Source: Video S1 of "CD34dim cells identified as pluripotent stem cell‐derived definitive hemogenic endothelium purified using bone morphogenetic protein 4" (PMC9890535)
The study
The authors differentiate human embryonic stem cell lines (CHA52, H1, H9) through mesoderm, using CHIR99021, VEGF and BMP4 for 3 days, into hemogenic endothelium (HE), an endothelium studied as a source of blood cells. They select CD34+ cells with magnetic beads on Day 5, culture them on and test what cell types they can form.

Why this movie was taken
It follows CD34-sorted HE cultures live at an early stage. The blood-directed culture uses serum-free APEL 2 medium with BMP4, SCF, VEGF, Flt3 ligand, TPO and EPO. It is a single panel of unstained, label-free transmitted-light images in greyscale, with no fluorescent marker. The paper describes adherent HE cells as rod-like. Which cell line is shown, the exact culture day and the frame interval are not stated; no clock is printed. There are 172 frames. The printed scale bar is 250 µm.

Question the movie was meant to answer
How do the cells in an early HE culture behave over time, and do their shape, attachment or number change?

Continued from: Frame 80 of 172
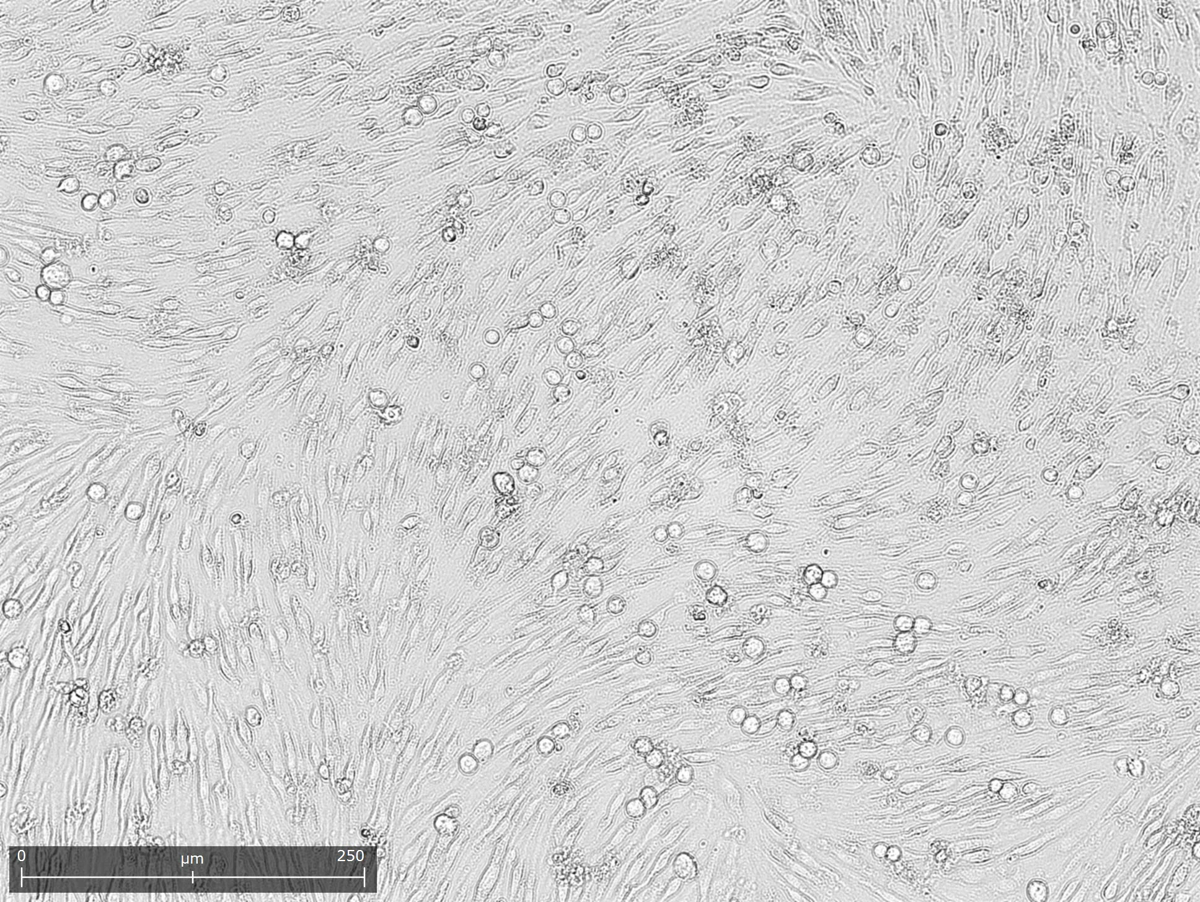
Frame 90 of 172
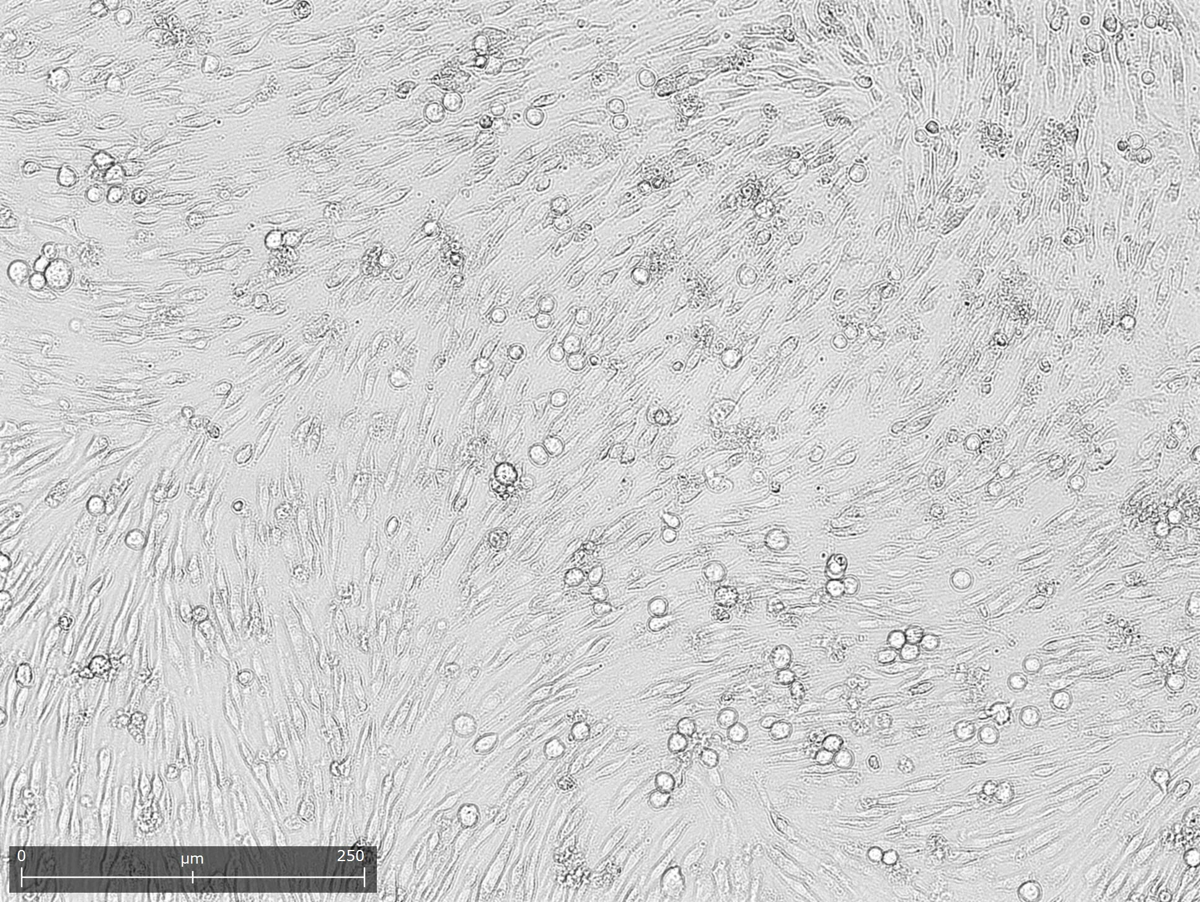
The weakly attached population still grows by division, while cells in other groups separate and change shape. Right of the lower centre, a trio with one large member becomes a tight set of five late in the interval. The large member is replaced between neighbouring views by two smaller touching cells, so it probably divides, and a pale lens-shaped cell that had come alongside makes up the fifth. One group can therefore grow by division and by arrival at once.

The sisters just below the centre stay paired and keep turning around each other. One becomes angular or pointed but neither spreads into a spindle, so division and motile shape change occur in the same lineage. Farther down, another pair separates into a large round cell and a teardrop-shaped one, as expected of weak contacts and crawling.

The dark-rimmed cell holding granular material becomes irregular, overlaps the clump, then rounds up as the remaining clump looks smaller. Uptake of dying material, overlap, loss of fragments or simple rounding before mitosis could look alike. The spindle layer stays aligned, with no traceable release.

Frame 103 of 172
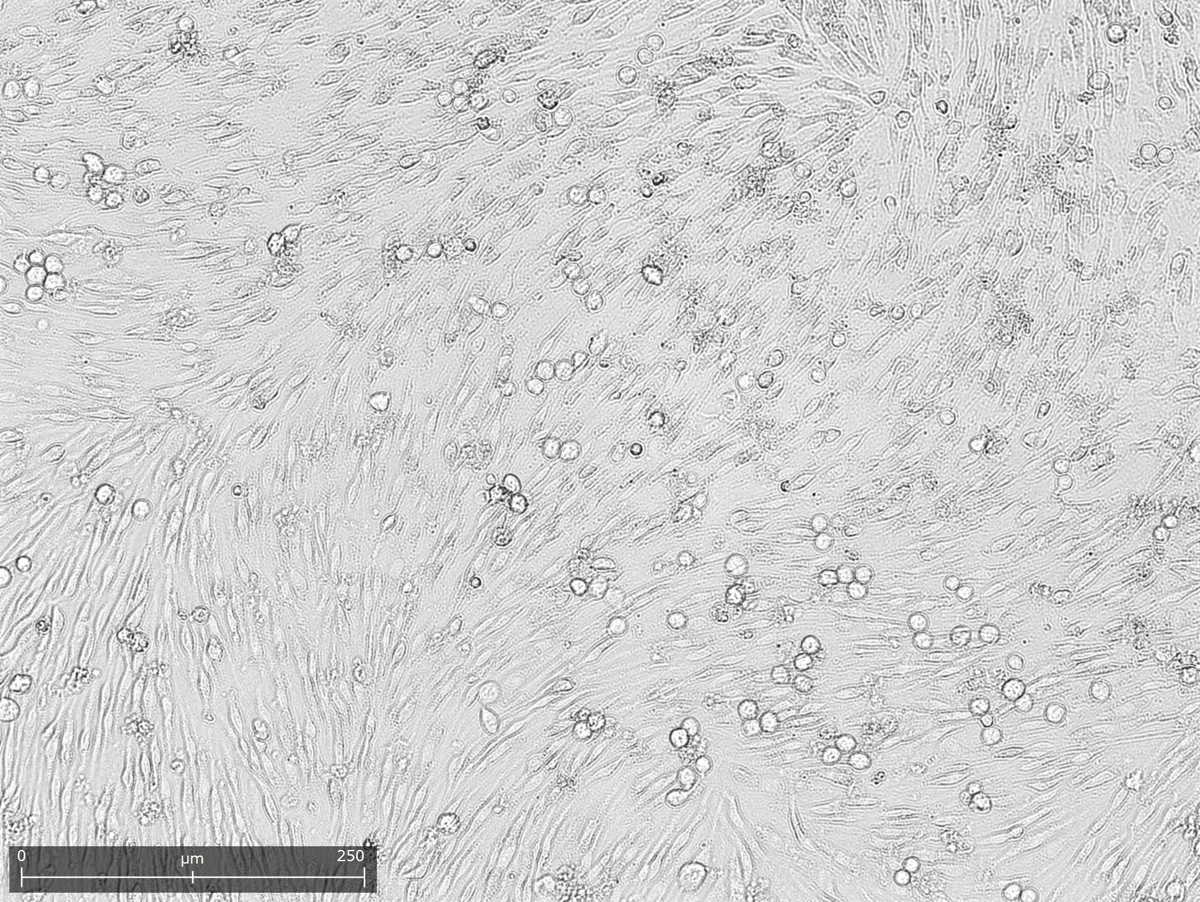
Two cells whose fate was uncertain appear to divide, so both were alive and cycling. Just left of centre, the large dark-rimmed cell holding granular material stays single at first, then gives way between neighbouring views to two smaller touching cells. A neighbouring pair stays two throughout, so it did not supply the extra cell. The sisters stay round and attached to the clump, so this hold survives division. Their mother's earlier rounding was probably mitotic, which argues against reading it as uptake of dying material.

Near the left edge, the large cell that joined the round trio is a sphere about 21 µm across. It blebs vigorously in mid-interval and within two frames three cells of about 13–15 µm occupy its place, making a rosette of about six. Three such cells hold about the sphere's volume, so a three-way split, as polyploid cells can make, is a likelier guess than an ordinary division, although an arrival is possible. This counts further against early death.

Elsewhere contacts remain temporary: the five-cell set at lower right opens into a looser row, while a cell above the centre turns teardrop-shaped, then angular. The spindle layer stays aligned, without traceable release.

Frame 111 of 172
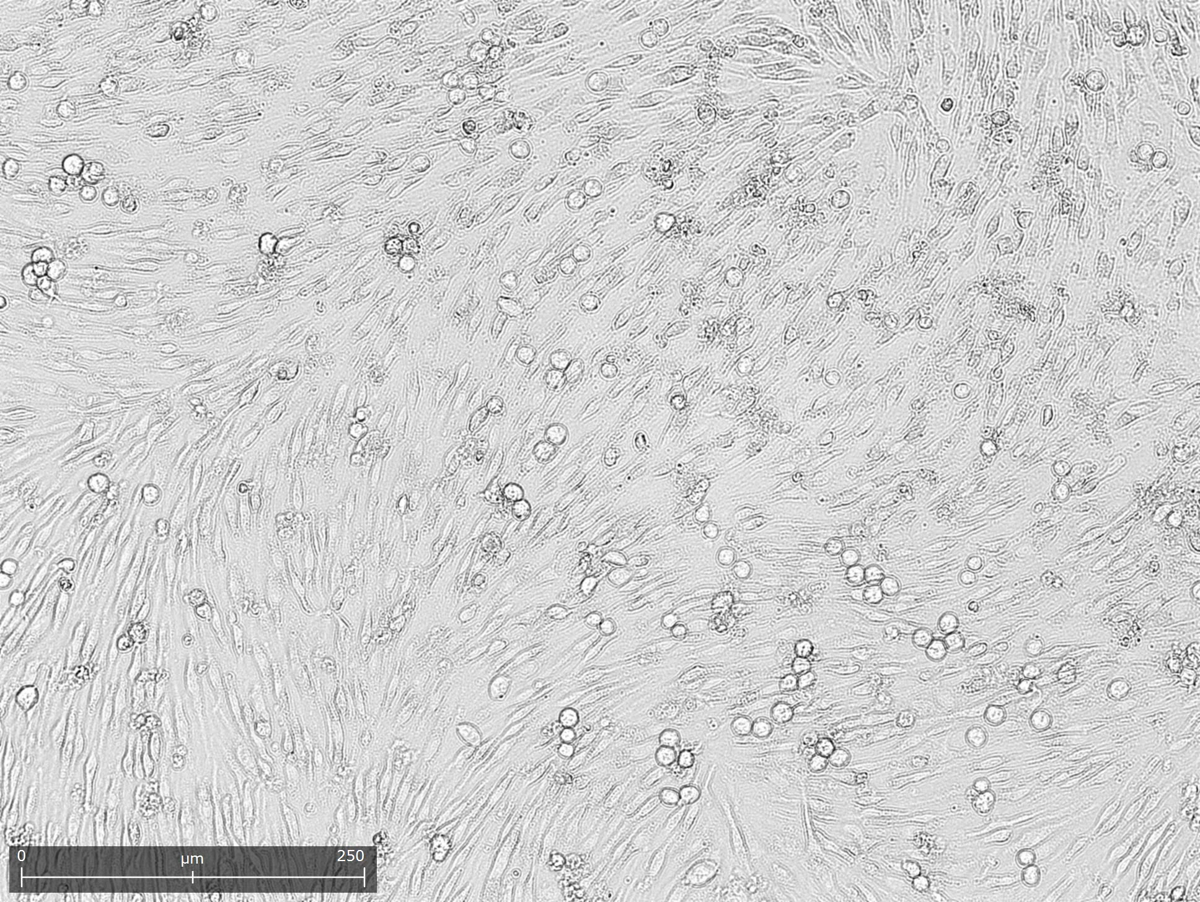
The round cells are still cycling, several at once. Just below and right of the centre, two separate large round cells each become a smaller touching pair between the same two neighbouring views, and a third cell above and to their right elongates and then gives way to a pair. Neither place loses a round neighbour, so these are divisions rather than meetings.

One of the motile, angular cells also appears to divide. Left of centre, a pointed cell rounds up and enlarges over several views, becomes irregular beside a granular clump, then is quickly replaced by two smaller cells one above the other. Loss of protrusions followed by an irregular outline fits mitotic rounding and a blebbing cytokinesis, so crawling and proliferation probably belong to one population.

At lower right, a set of four and a neighbouring trio draw toward each other without adding a cell, so groups can also grow by meeting. Left of the upper centre, separate cells gather around granular material. Adhesion to dying material is recurrent, but uptake remains unseen. The spindle layer stays aligned, with no traceable release.

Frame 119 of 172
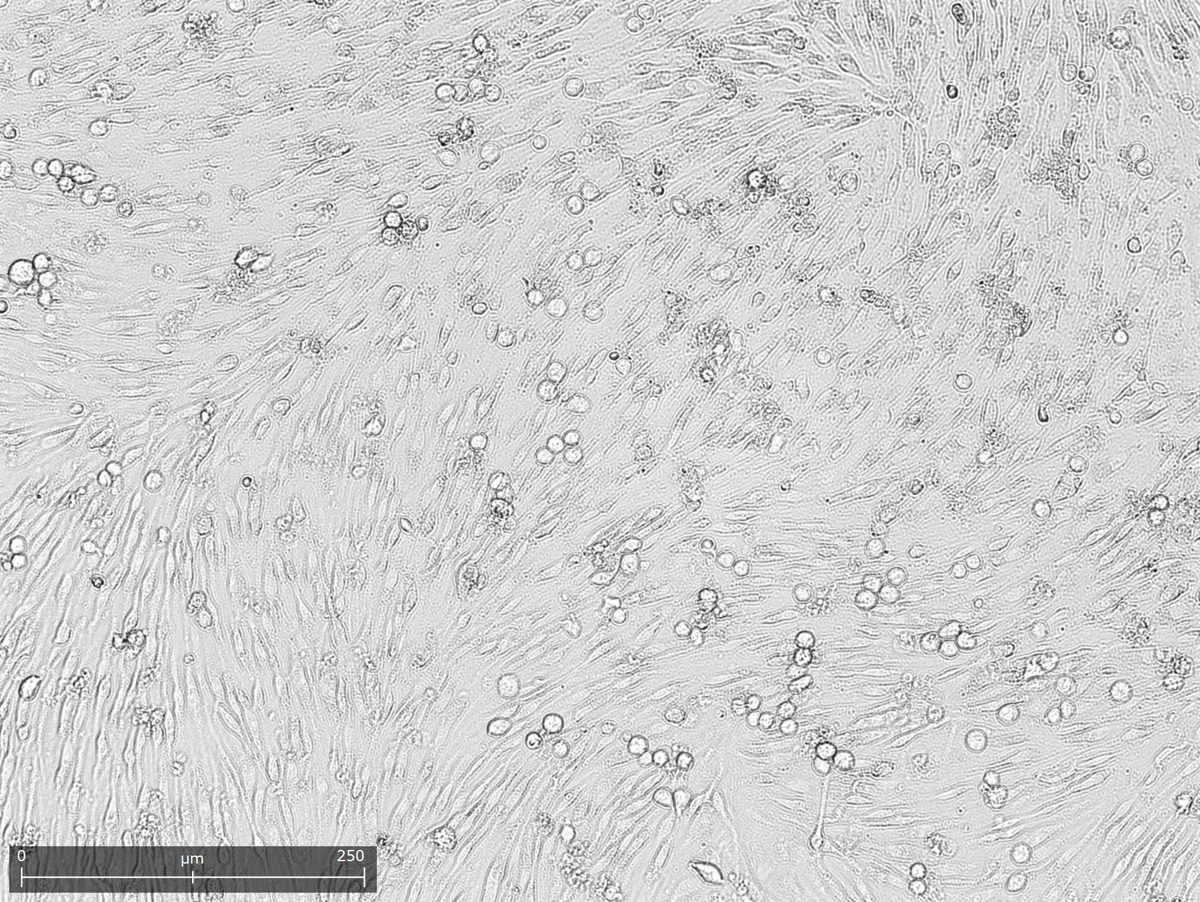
The weakly attached cells keep cycling, and two sisters now divide almost together. The large round pair just below the centre arose from one cell near frame 24 and stayed paired and enlarging. One sister now splits, and the other follows within about two frames, leaving a compact set of four. Their full cycle therefore lasted about 92–94 frames, and the sisters kept step. At lower right, two more large cells become pairs. Left of centre, the two cells on the granular clump stretch into lens and pear shapes, and one is round again by the end, so daughters can soon resume motile shape change.

At the left edge, a sphere about 21 µm across reappears in the rosette between two neighbouring views, while the group seems to lose about one cell. The earlier split was probably incomplete and its products re-fused, although overlap could mislead. Furrow regression is known in megakaryocytic cells (PMC3021501).

Above the centre, a round cell becomes coated in granular material, without visible engulfment. At lower right, a thin process about 60 µm long reaches from a cluster to a bulbous end, probably a stretched or retracting cell. The spindle layer stays aligned, with no traceable release.

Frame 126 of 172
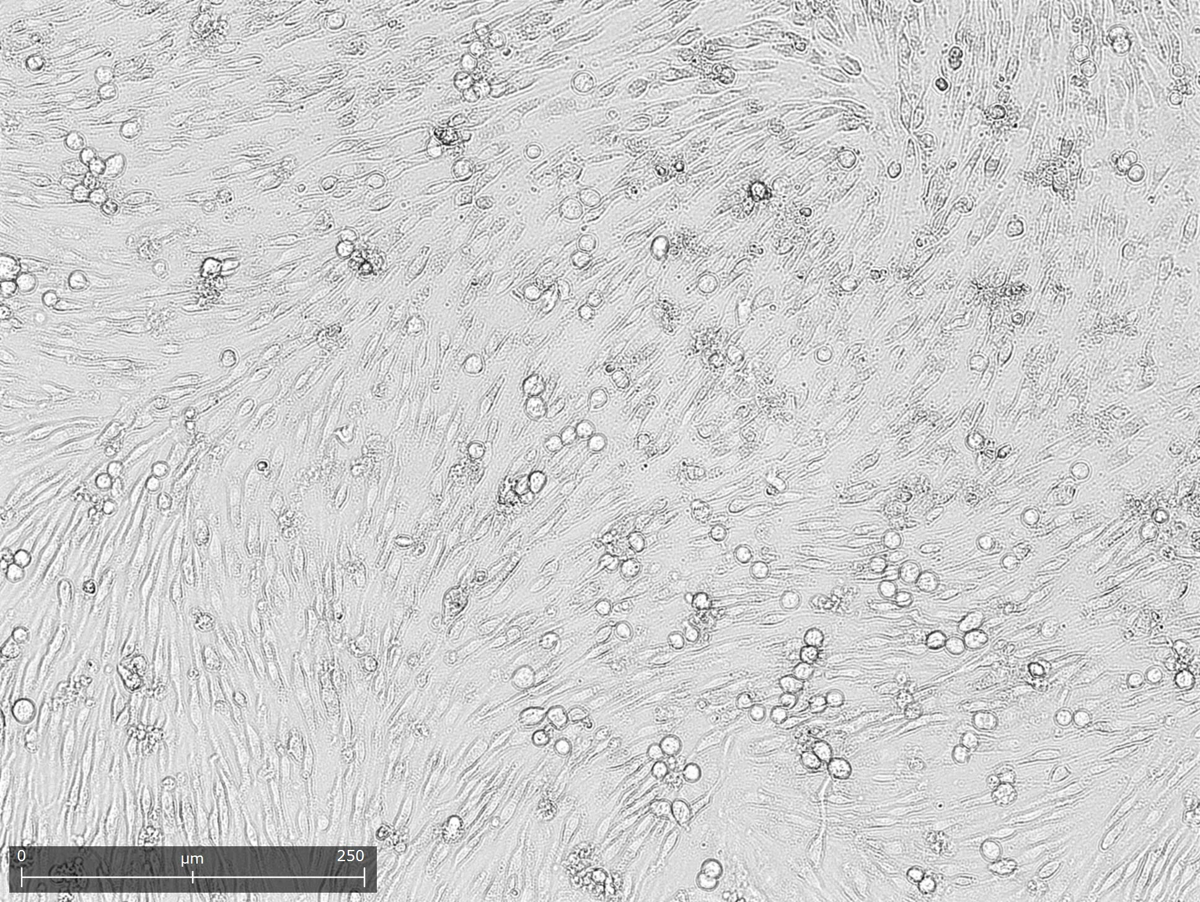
One more motile, pointed cell appears to enter the cell cycle, so crawling and division again look like alternating states of the same weakly attached cells. At the bottom of the field, a dark-rimmed, lens-shaped cell first turns angular, then becomes a large sphere, and by the end gives way to two touching round cells. That order fits mitotic rounding followed by division, although no cleavage line is visible.

The compact set of four below the centre opens into a row without adding cells. Above it, a cell among round neighbours becomes star-shaped, then stretches and narrows, probably through actin-driven protrusion.

To the upper left, round cells and their granular clump travel together about 35–40 µm, fairly steadily, while another group moves differently. Their attachment is therefore firm enough for cells to haul dying material, though local flow could help; uptake remains unseen. At lower right, the thin process loses its obvious bulb but leaves a faint strand, as a retraction fibre might. The spindle layer stays aligned, with no traceable release.

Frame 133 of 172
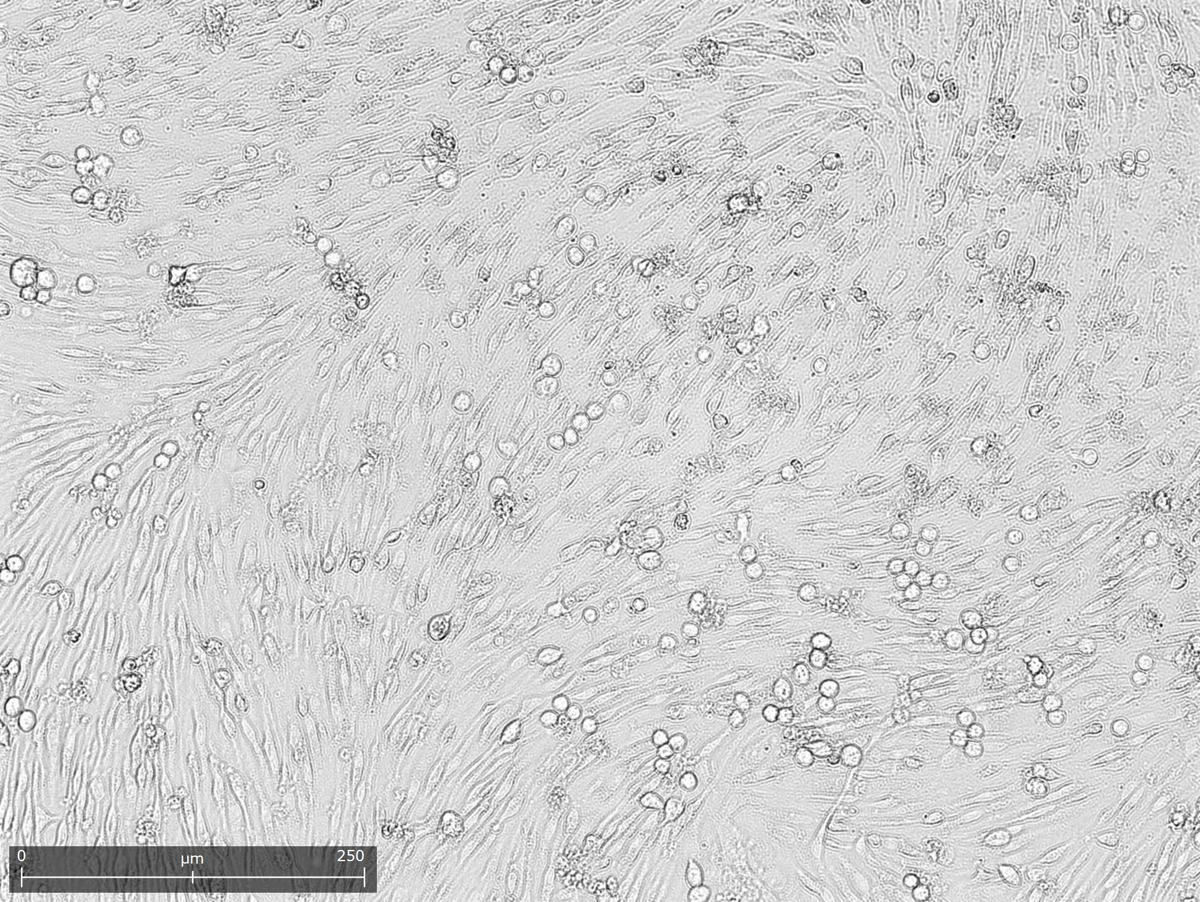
The round cells keep cycling, and daughters can soon behave differently. Near the lower left edge, a large sphere remains single at first, then two smaller touching cells take its place by mid-interval. They stay paired and round, so division is likely, though neighbours there could have shifted in.

Just left of centre, the sisters on the granular clump separate midway: one lets go and becomes fainter, perhaps rising from focus, while the other keeps its hold. Adhesion to dying material therefore seems to be set cell by cell. At the bottom, one cell of the newly divided pair becomes pointed, consistent with a return to motility after mitosis.

To the upper left, a dark-rimmed cell turns angular as it and its clump travel about 25 µm, supporting active hauling. At lower right, the thin strand's upper end tracks a moving round cell while its lower end holds, as expected of an anchored tether or retraction fibre. The spindle layer stays aligned, with no traceable release.

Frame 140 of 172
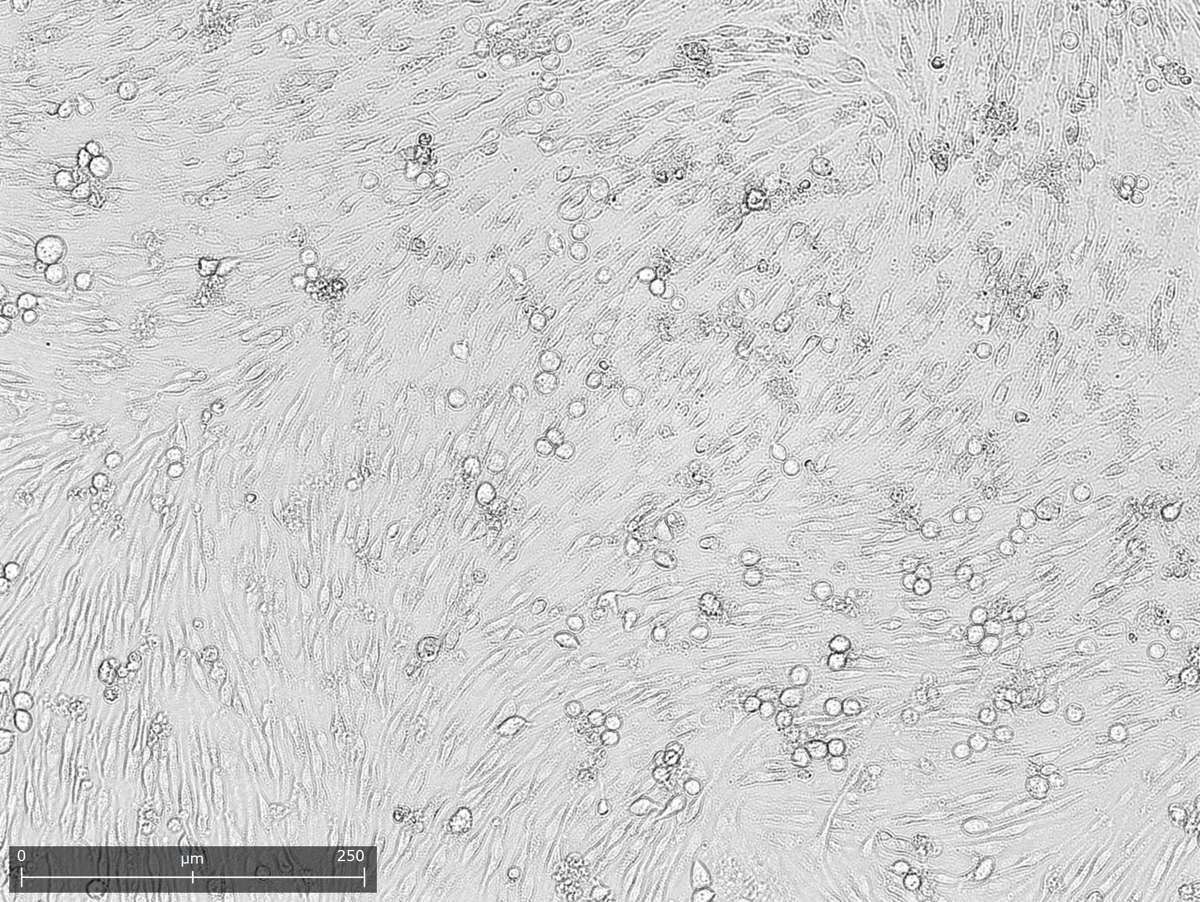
A cell holding granular material above and right of the centre probably divides early on. It is single and irregular at first, then two bright, touching round cells take its place in quick succession. They stay paired beside the remaining clump to the end, so this looks like another division completed in contact with dying material. A brief overlap with a neighbour cannot be excluded.

Other changes are regrouping rather than growth. The row of four near the centre folds and leaves a compact trio with the fourth cell apart, while the string of cells along the upper-left clump draws into a tighter cluster. The pointed cell nearby moves another 20–25 µm with its clump, strengthening active hauling.

The giant sphere at the left edge moves about 25 µm without dividing. At lower right, the strand fades and no longer clearly meets a round cell, so the tether may have released. The spindle layer stays aligned, with no traceable release.

